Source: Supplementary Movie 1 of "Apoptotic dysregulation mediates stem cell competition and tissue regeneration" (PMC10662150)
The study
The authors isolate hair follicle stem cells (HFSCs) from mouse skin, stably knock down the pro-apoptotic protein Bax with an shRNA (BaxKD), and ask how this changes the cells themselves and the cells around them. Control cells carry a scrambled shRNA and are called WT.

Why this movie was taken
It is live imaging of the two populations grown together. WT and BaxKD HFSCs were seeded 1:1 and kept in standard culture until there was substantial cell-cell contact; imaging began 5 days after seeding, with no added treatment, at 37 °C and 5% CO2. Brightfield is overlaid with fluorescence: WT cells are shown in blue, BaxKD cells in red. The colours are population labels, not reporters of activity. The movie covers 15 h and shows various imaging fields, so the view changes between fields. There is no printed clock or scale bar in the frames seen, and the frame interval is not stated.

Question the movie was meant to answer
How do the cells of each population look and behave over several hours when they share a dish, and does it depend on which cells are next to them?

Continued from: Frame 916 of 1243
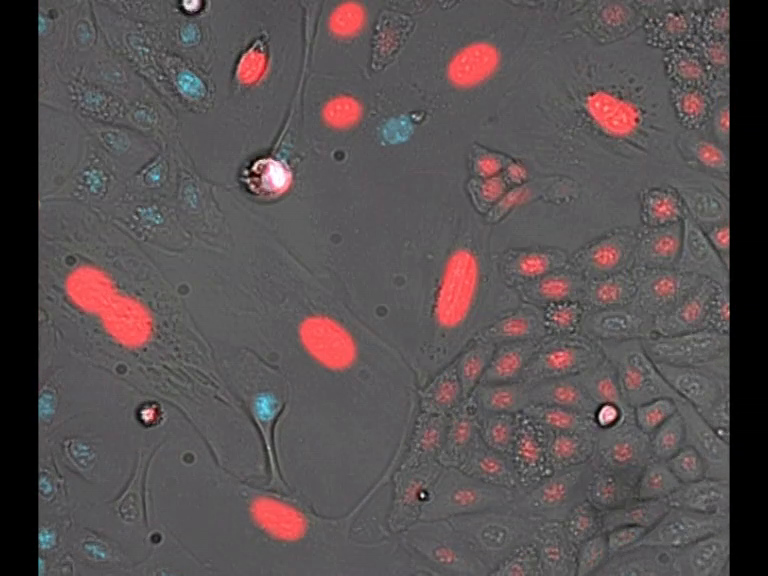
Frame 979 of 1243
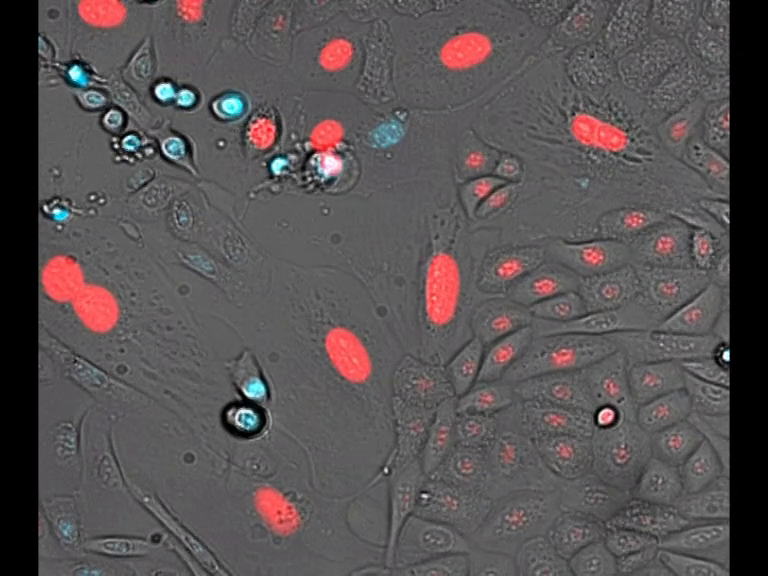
WT cells on one side of this field now collapse in quick succession, but not in the order a simple contact effect predicts. One draws into a teardrop, and others behind it become balls or beaded fragments. A small WT group nearer the bilobed giant BaxKD cell stays flat, so individual death threshold or accumulated stress probably matters more than touching BaxKD cells. The WT spindle with the long process retracts, and its faint, spread nuclear signal becomes a small bright body among broken arms, suggesting chromatin condensation in apoptosis. The dual-signal ball beside it gains a clear bulge, perhaps membrane swelling after death. Other WT balls appear abruptly and probably drifted in.

The BaxKD sheet mostly recovers, losing granules and sharpening its borders. The larger BaxKD cells fare less well: the contracted one flattens only briefly before vacuoles gather around its nucleus and it draws in again, and the lowest giant's nucleus turns patchy amid vacuoles. The bilobed nucleus narrows at its waist, so it may be two touching nuclei.

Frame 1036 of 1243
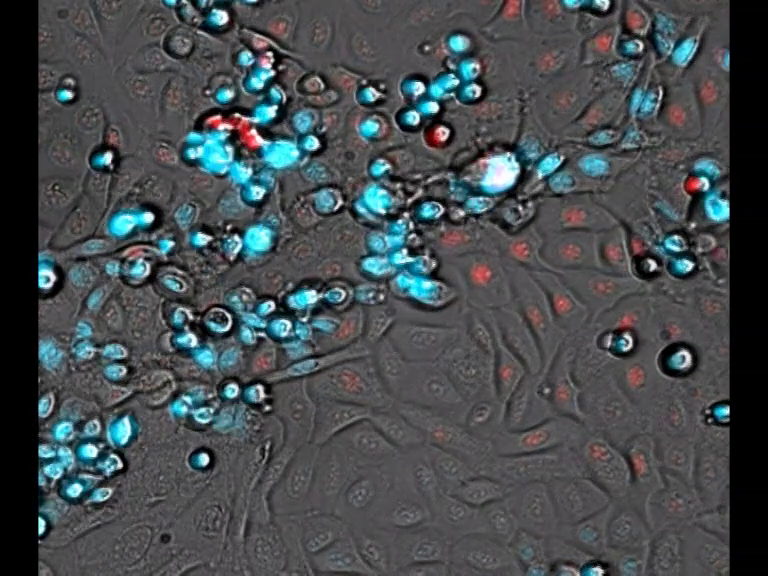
A giant BaxKD cell now collapses abruptly in a new field, showing that giant cells are not always the persistent ones. It starts very flat, with a huge nucleus, at the border between WT cells and the BaxKD sheet. It is still flat at frame 997, and by frame 1000 it is a small, strongly labelled body with beaded, branching arms, and it never respreads. That looks like failed adhesion under strong contraction, probably apoptosis or another death that low Bax cannot block; Bak, whose role overlaps with Bax [PMC4632322], can also permeabilise mitochondria. The body shows only BaxKD signal at first and strong WT signal later. That could be an overlying WT cell, engulfment, or a signal that dying bodies gain whatever their origin, since a dying cell in an earlier BaxKD sheet made a similar switch. Two granular BaxKD cells farther along also round up, but one has begun to respread.

WT cells, many already round, heap into tighter clumps and strings. Contraction of the giant cell may have dragged attached neighbours along, yet several WT cells beside it stay flat. Most BaxKD cells remain joined, and no bare patch persists, so neighbours probably spread into the vacated space.

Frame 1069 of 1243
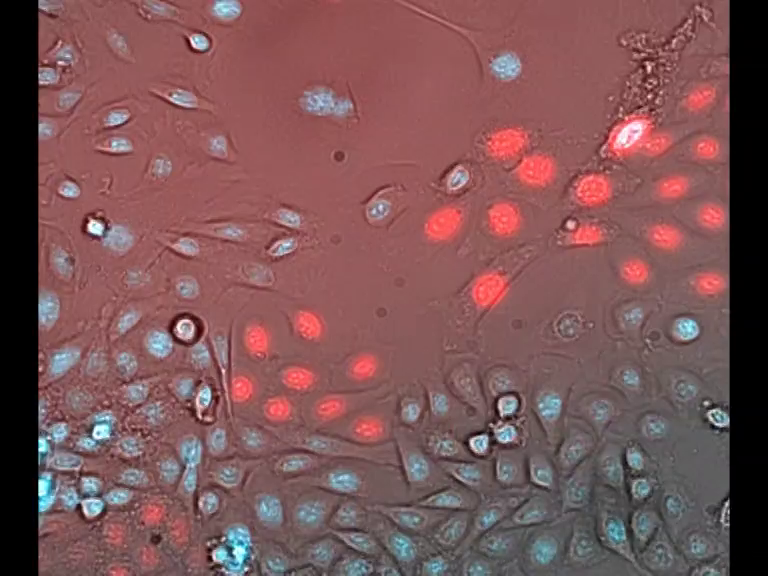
WT cells at the failing border now lose grip on each other as well as on the dish: packed clumps loosen into separate balls, and one group breaks into dark, grainy pieces. The WT column along the far side stretches from spread cells into a beaded string. The large dual-signal body left by the giant BaxKD cell drifts across its neighbours, then vanishes, so it probably detached; never respreading supports death, though lysis is unseen. The jagged BaxKD remnant also compacts into lobes, while the surrounding BaxKD sheet stays flat and joined.

The movie then moves to another field, where most WT cells are still spread, including those next to a small BaxKD group, so contact again does not mean immediate loss. Two very flat WT cells have large nuclei, one lobed, so giant size is not a product of Bax knockdown alone. A contracted dual-signal cell trails a strand of granular debris, probably remains of earlier deaths.

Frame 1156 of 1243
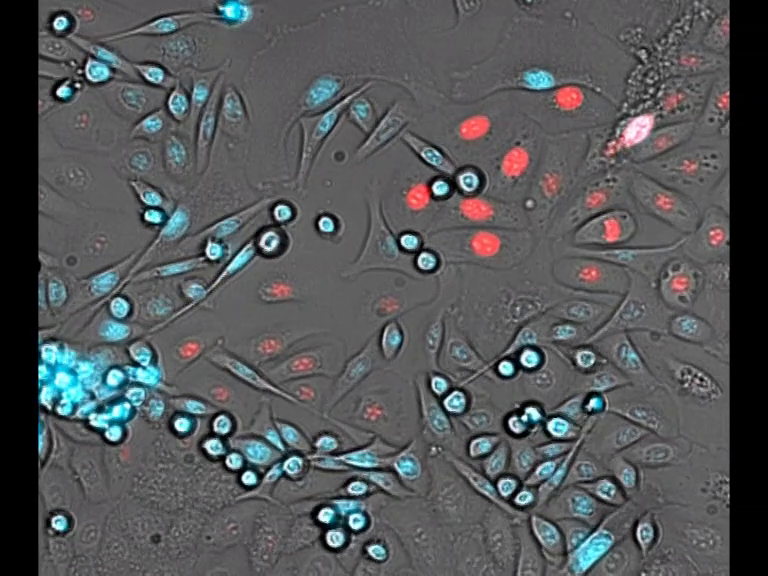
WT cells that were still spread at the last note now fail in two waves. Those next to the granular sheet go first: they bleb, break into chains of grainy fragments and leave lines of refractile balls beside a growing heap. The broader WT sheet on the far side narrows into spindles, then rounds late in the interval. One blebbing cell among the BaxKD cells seems to become a smooth ball without respreading, as apoptotic cells can. WT cells are not passive, though: one spindle swings round and advances with a ball attached, so it probably still crawls, or recoils as neighbours let go. A flat WT cell with a large nucleus persists against BaxKD cells.

Very weakly labelled flat cells now occupy ground the WT sheet held, probably BaxKD survivors spreading, though their label is too faint to be sure. Most BaxKD cells stay attached, but several gain perinuclear vacuoles, and one that is probably BaxKD shrinks into a dark, granular body, so their protection remains partial.

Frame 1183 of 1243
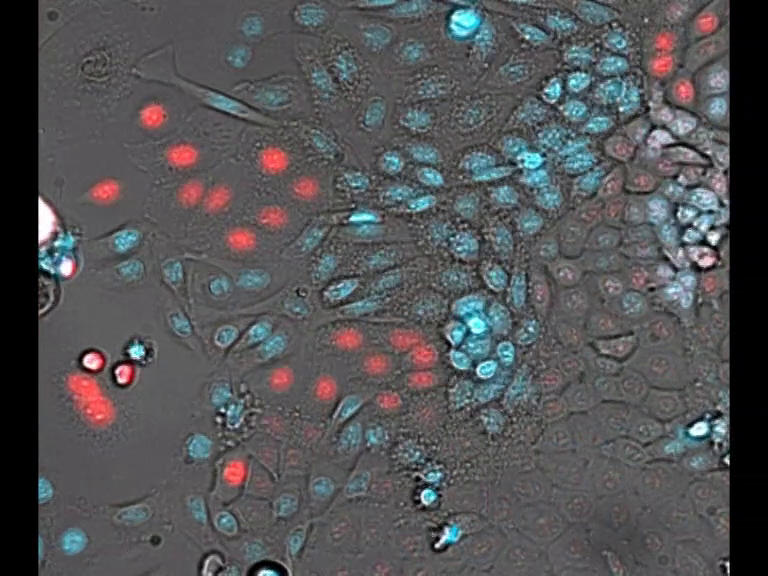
WT cells begin this new field as a large, mostly spread sheet, then crowd and heap together, so the flat cells have not recovered from the collapse seen before. WT cells beside a compact BaxKD group change first: a short row of rounded cells grows into a domed cluster, while those BaxKD cells keep their nuclei and attachment. Yet many WT cells near the other BaxKD group stay flat and keep shifting position, so contact alone again does not set the timing. Granules build up through the WT sheet, probably as stress spreads, and a grainy group at its lower edge condenses into refractile bodies.

The tightly packed dual-signal cells on the far side also fail. Their smooth cobblestone becomes angular and heaped, and gaps open, as if contraction overcomes adhesion; signal overlap leaves their identity uncertain. Most BaxKD cells hold, although two beside a giant or paired-nucleus BaxKD cell remain rounded throughout, next to a WT ball that turns spiky, probably through late apoptotic blebbing.

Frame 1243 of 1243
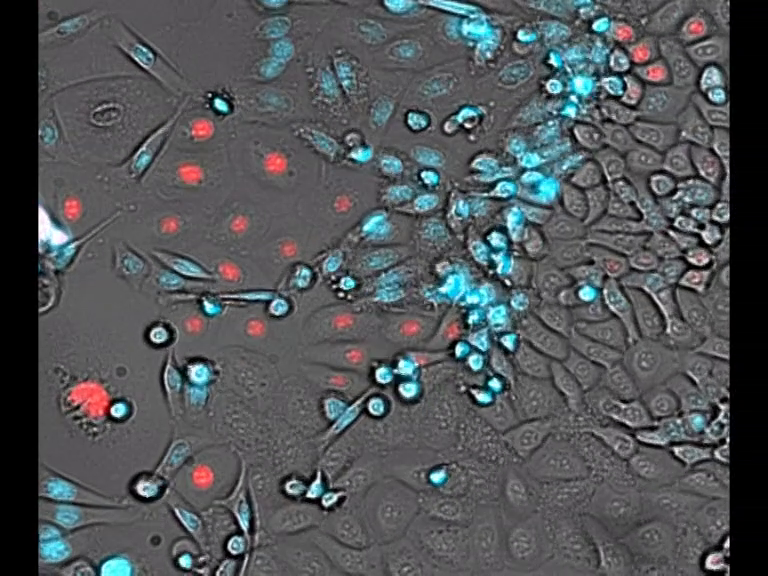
WT cells finish the movie by failing along the crowded band. The domed cluster loosens into separate refractile balls, and the packed column becomes a jagged heap. One flat WT cell bordering the BaxKD group shrinks to a small bright body ringed with blebs, as expected in apoptosis. Yet many WT cells farther back, including some near the upper BaxKD group, remain flat, so local crowding and individual threshold probably matter alongside contact.

Both BaxKD groups stay attached and spread. Two of their cells stretch toward the failing cluster, perhaps pulled by it. Protection is still partial: the giant or paired-nucleus BaxKD cell draws into a ragged, granular mass, and the rounded BaxKD cells beside it disappear one after another. The far-side cells grow more angular and separate, but their fading label still hides their identity.

Across fields, WT cells collapse more consistently than BaxKD cells. Without separately grown populations here, the movie cannot distinguish BaxKD-induced killing from shared stress meeting different death thresholds.

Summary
Bax normally helps stressed cells permeabilise their mitochondria and activate caspases, so BaxKD stem cells should have a higher death threshold. The movie shows fourteen fields in turn, each a clip of nearly 90 frames. The seventh and eighth share cells that change in step, so the fields were filmed in parallel; if each clip spans the stated 15 h, frames are about 10 min apart. At frame 1, BaxKD cells formed a flat sheet around WT islands already containing rounded cells, and by frame 88 most of those WT cells had collapsed. Other fields began with spread WT cells (frames 268 and 625), which then contracted, rounded, heaped or fragmented (to frames 355 and 712). This fits failing adhesion under continuing contraction; in apoptosis, caspase-cleaved ROCK1 drives such contraction and blebbing [PMC8087448], though no caspase or lysis marker proves death here. Some collapse began at BaxKD borders, some inside crowded WT islands. BaxKD cells mostly stayed attached, several rounded or grainy ones recovered, and some divided. A few failed, including a giant cell between frames 997 and 1000. At frame 1243, WT cells along a crowded band were refractile heaps, while many farther back remained flat.

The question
The movie answers this partly. WT cells in mixed culture round, cluster and fragment more consistently than BaxKD cells (frames 1–88, 268–445, 535–622 and 1159–1243). A rough count over all fields finds about a fifth of clearly labelled WT area dark-edged and refractile early in the clips and about three fifths at their ends, against about 6% and 13% for BaxKD. Very faint cells escape this count, and dying bodies can switch signal (frames 421–445 and 1006–1036), so some refractile WT bodies may not have begun as WT. Dependence on neighbours is less clear. Contact fits frame 295, where border WT cells contracted first, and frame 445, where a WT pair surrounded by BaxKD cells had rounded. Against a simple contact rule, interior WT cells failed at nearly the same time as border cells (frame 712), and some WT cells near BaxKD cells stayed flat (frames 979 and 1243). Without separate cultures in the same conditions, BaxKD-induced killing cannot be distinguished from crowding or shared stress, possibly including the imaging light.

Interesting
Giant, flat BaxKD cells with huge, paired or bilobed nuclei recur in separate places (frames 625 and 979). Low Bax may let failed divisions or senescent cells persist. I am confident of their size but not of the cause, since WT giants exist too (frame 1069), one BaxKD giant collapsed, and one large BaxKD nucleus divided into two separate cells (frames 463–532). DNA content, senescence and differentiation markers in separate cultures would test this, as would restoring Bax.

BaxKD cells can reverse rounding and granularity (frames 535 and 979), while WT collapse seldom reversed; some BaxKD rounding was simply mitosis (frames 463 and 901). BaxKD cells may survive partial mitochondrial damage. The recovery is visible in several cells; the mechanism is a guess. Cytochrome c and caspase reporters, with Bax restoration or added Bak loss, would test it.

WT cells often fail in sequence along strings and heaps, with joined cells apparently pulling together (frames 622 and 889). Mechanical tugging or a signal from dying cells could spread failure, although differing thresholds could also stagger it. I am moderately sure of the sequence, not of propagation. Laser-killing one WT cell, with and without myosin or caspase inhibition, would test it.

